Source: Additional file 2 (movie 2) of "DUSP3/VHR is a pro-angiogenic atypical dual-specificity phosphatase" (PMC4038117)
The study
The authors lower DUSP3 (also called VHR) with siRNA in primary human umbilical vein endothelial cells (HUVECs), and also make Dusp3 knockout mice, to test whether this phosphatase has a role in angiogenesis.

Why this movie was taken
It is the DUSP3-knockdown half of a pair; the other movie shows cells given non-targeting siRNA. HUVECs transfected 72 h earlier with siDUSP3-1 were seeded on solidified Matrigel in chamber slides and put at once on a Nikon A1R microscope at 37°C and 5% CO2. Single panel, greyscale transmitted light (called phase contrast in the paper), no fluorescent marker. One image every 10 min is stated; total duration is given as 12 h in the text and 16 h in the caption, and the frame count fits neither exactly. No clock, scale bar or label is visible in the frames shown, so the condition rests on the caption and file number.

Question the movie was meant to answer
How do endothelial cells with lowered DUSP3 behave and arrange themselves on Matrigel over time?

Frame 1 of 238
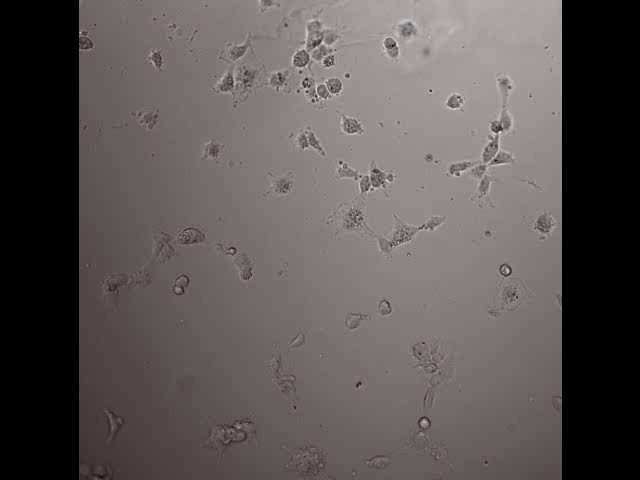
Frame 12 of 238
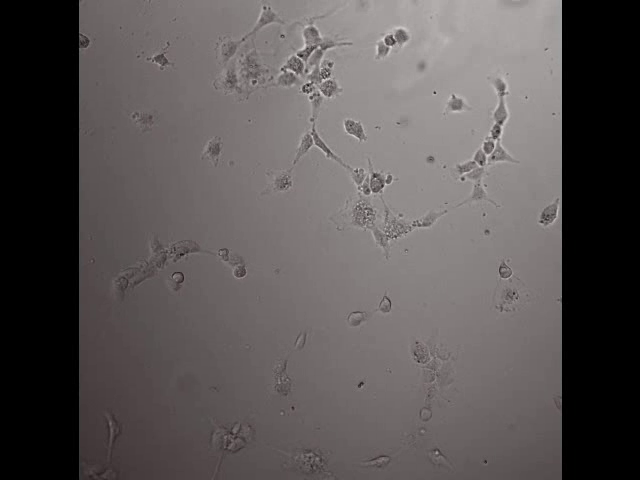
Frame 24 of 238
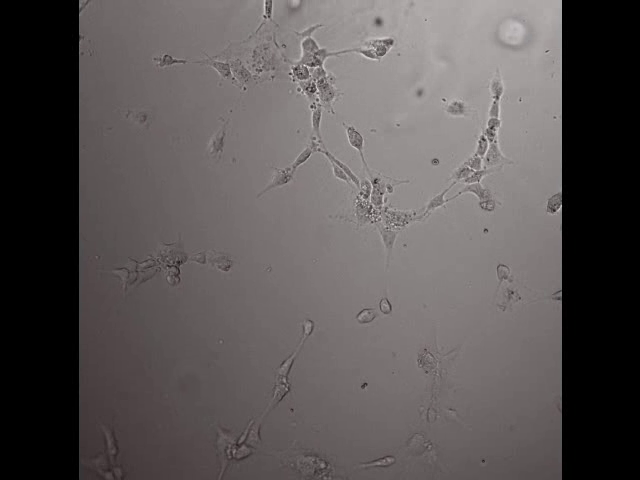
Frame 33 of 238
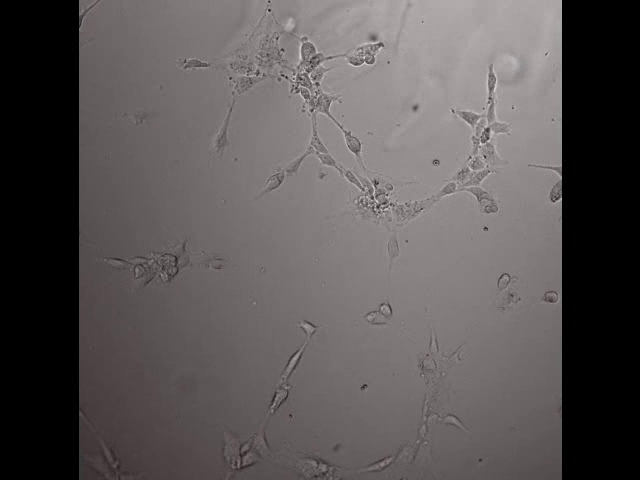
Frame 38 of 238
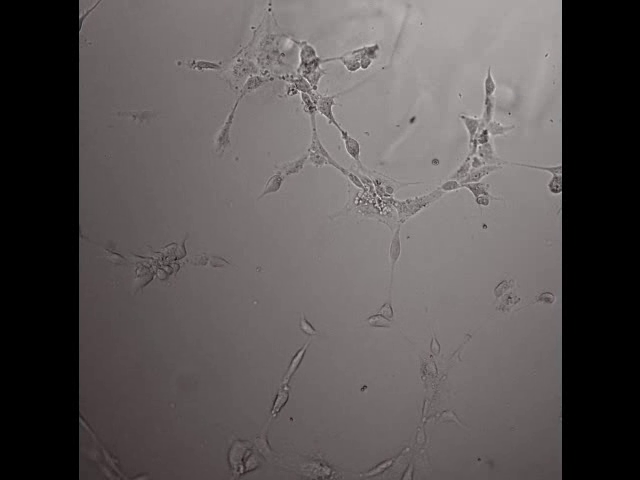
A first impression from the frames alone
Two particles converge on the side arm from opposite sides, a possible built-in strain gauge for the gel. Seen: from frame 1 the two particles move in opposite directions toward the side arm, and their separation falls to roughly half by about frame 122 (by eye on the close-ups). The ringed particle ends lying on the cord. A third particle inside the lower ring stays almost fixed over the whole movie, so stage drift alone cannot explain this. Known: endothelial cells pull and gather soft basement-membrane gel. Inference: the arm draws matrix in from both sides. The motion starts before the dark particle has any visible cell contact, so unmarked debris may allow a traction or strain comparison with the control movie. The particles' depth is unknown.

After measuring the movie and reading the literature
Two specks close in on an endothelial cord
Two specks on opposite sides of one forming cord of blood-vessel cells draw together to half their spacing in about 8 hours, but a cell grabs one of them part-way, neighbouring specks do not clearly follow, and pulling of this soft gel by such cells is already known from proper bead experiments.

The two tests that the idea most needs are not met. Neighbouring debris does not clearly converge in this movie, and the markers' depth, a cell-free gel and a contractility block cannot be checked. What remains is one particle pair at one cord.

When endothelial cells settle on Matrigel they gather into cords and tug on a very soft gel. The first reader saw two specks closing in from opposite sides of a cord and proposed that they report gel strain.

The convergence of this pair is real. The file holds 96 distinct images padded with duplicates. Separation falls from 96 px at frame 1 to 80 at frame 46, 48 at frame 121 and 37 at frame 176, with noise below half a pixel. A moving stage cannot do that.

The details weaken the gauge. The speck called nearly fixed travels about 18 px, close to the ringed speck's 21 px, so nothing in the field is a fixed point. Relative to it, the ring does not approach the arm at all by frames 46 or 61; the dark speck does in every reference tried. The dark speck is not free either: a cell process reaches it at frames 46-51 and a spindle cell stays on it to about frame 106. Only 16 of 59 px of closure comes before visible contact. The first reader was right that motion starts earlier.

Other debris is mixed. With a cell mask cleared of fixed optical texture, 6 of 9 particles came nearer to cells by frame 46 (P = 0.08) and 3 of 6 by frame 61 (P = 0.46). Of 24 pairs straddling cells, 9 shrank and 10 grew. My earlier P of 0.02 did not survive the cleaner mask. In the control movie 4 of 5 particles came nearer (P = 0.18 at frame 46, 0.02 at frame 61), but one of them was met by a cell process. No knockdown effect can be claimed.

I still favour gel drawn in by cells for the early motion of this pair (about 60%, inference), then direct pulling. The dark speck does not spring back when the cell lets go, which fits lasting deformation but may reflect continued pull by the cord.

The source paper reports tube length and intersections only. Gel recruitment by HUVECs on Matrigel, with little recovery, was shown with embedded beads in PMC6327038, and PMC6834294 tracked gel features and proposed a contractility assay. The finding is a small, imperfect instance of known behaviour.

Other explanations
1. Direct pulling by cell processes: seen for 1 of the 2 particles from about f46-51 and for one control particle. Before f46 only processes too thin to resolve could do it. About 25% as the main early cause; likely the main late cause for the dark particle. 
2. Stage drift: cannot change a separation, so excluded for the convergence (under 2%), but it confuses single paths. 
3. Floating or convected debris: low jitter and later attachment argue against; depth unknown. About 5%. 
4. Gel settling or swelling without cells: the mixed directions of neighbouring debris neither support nor exclude it; no cell-free control. About 10%.

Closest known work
Nearest: PMC6327038 (opened, passages read): HUVECs on Matrigel with embedded fluorescent beads, imaged from seeding; cells recruit matrix beneath the forming network, with limited elastic recovery after lysis; crosslinked Matrigel gives short, random bead paths. Blebbistatin and Y-27632 lowered bead motion on their synthetic DexMA fibres. Same: cell type, gel, inward motion, lasting deformation. Differs: true beads, no DUSP3. 
PMC6834294 (opened, passages read): cells on Matrigel, including a HUVEC movie captioned as co-movement of cells and gel; recognizable features within the ECM were tracked (shown for A431), and Matrigel patterning was proposed as a contractility assay. Same: unlabelled gel features as markers. Differs: no debris pair, no DUSP3. 
Not opened, seen only as search openings: PMC6946139, PMC10721650, PMC2711623. 
Left as new: only that one debris pair in a DUSP3-knockdown movie behaves in a way that fits this.

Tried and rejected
Automatic linking of dark spots gave many low-contrast tracks that may be compression noise; replaced by forward-backward checked tracks plus hand-seeded particles. First nearest-cord test (P = 0.02 main, 0.04 control) used a mask contaminated by optical texture; after a cleaner mask the main-movie result was not significant. All-pairs test: median ratio at f61 0.96 near and 1.01 far in main, 1.00 and 0.99 in control, so no field-wide contraction. Straddling-pair test: 9 shrink, 10 grow of 24 in main; 1 shrinks, 2 grow of 7 in control. Debris speed (median 0.56 against 1.06 px per interval, n = 13 and 7) rejected as a knockdown effect. Lower-ring particle rejected as a fixed point. Faint folds in the gel could be out-of-focus objects and are not used as evidence. No DUSP3 and endothelial traction paper was found.

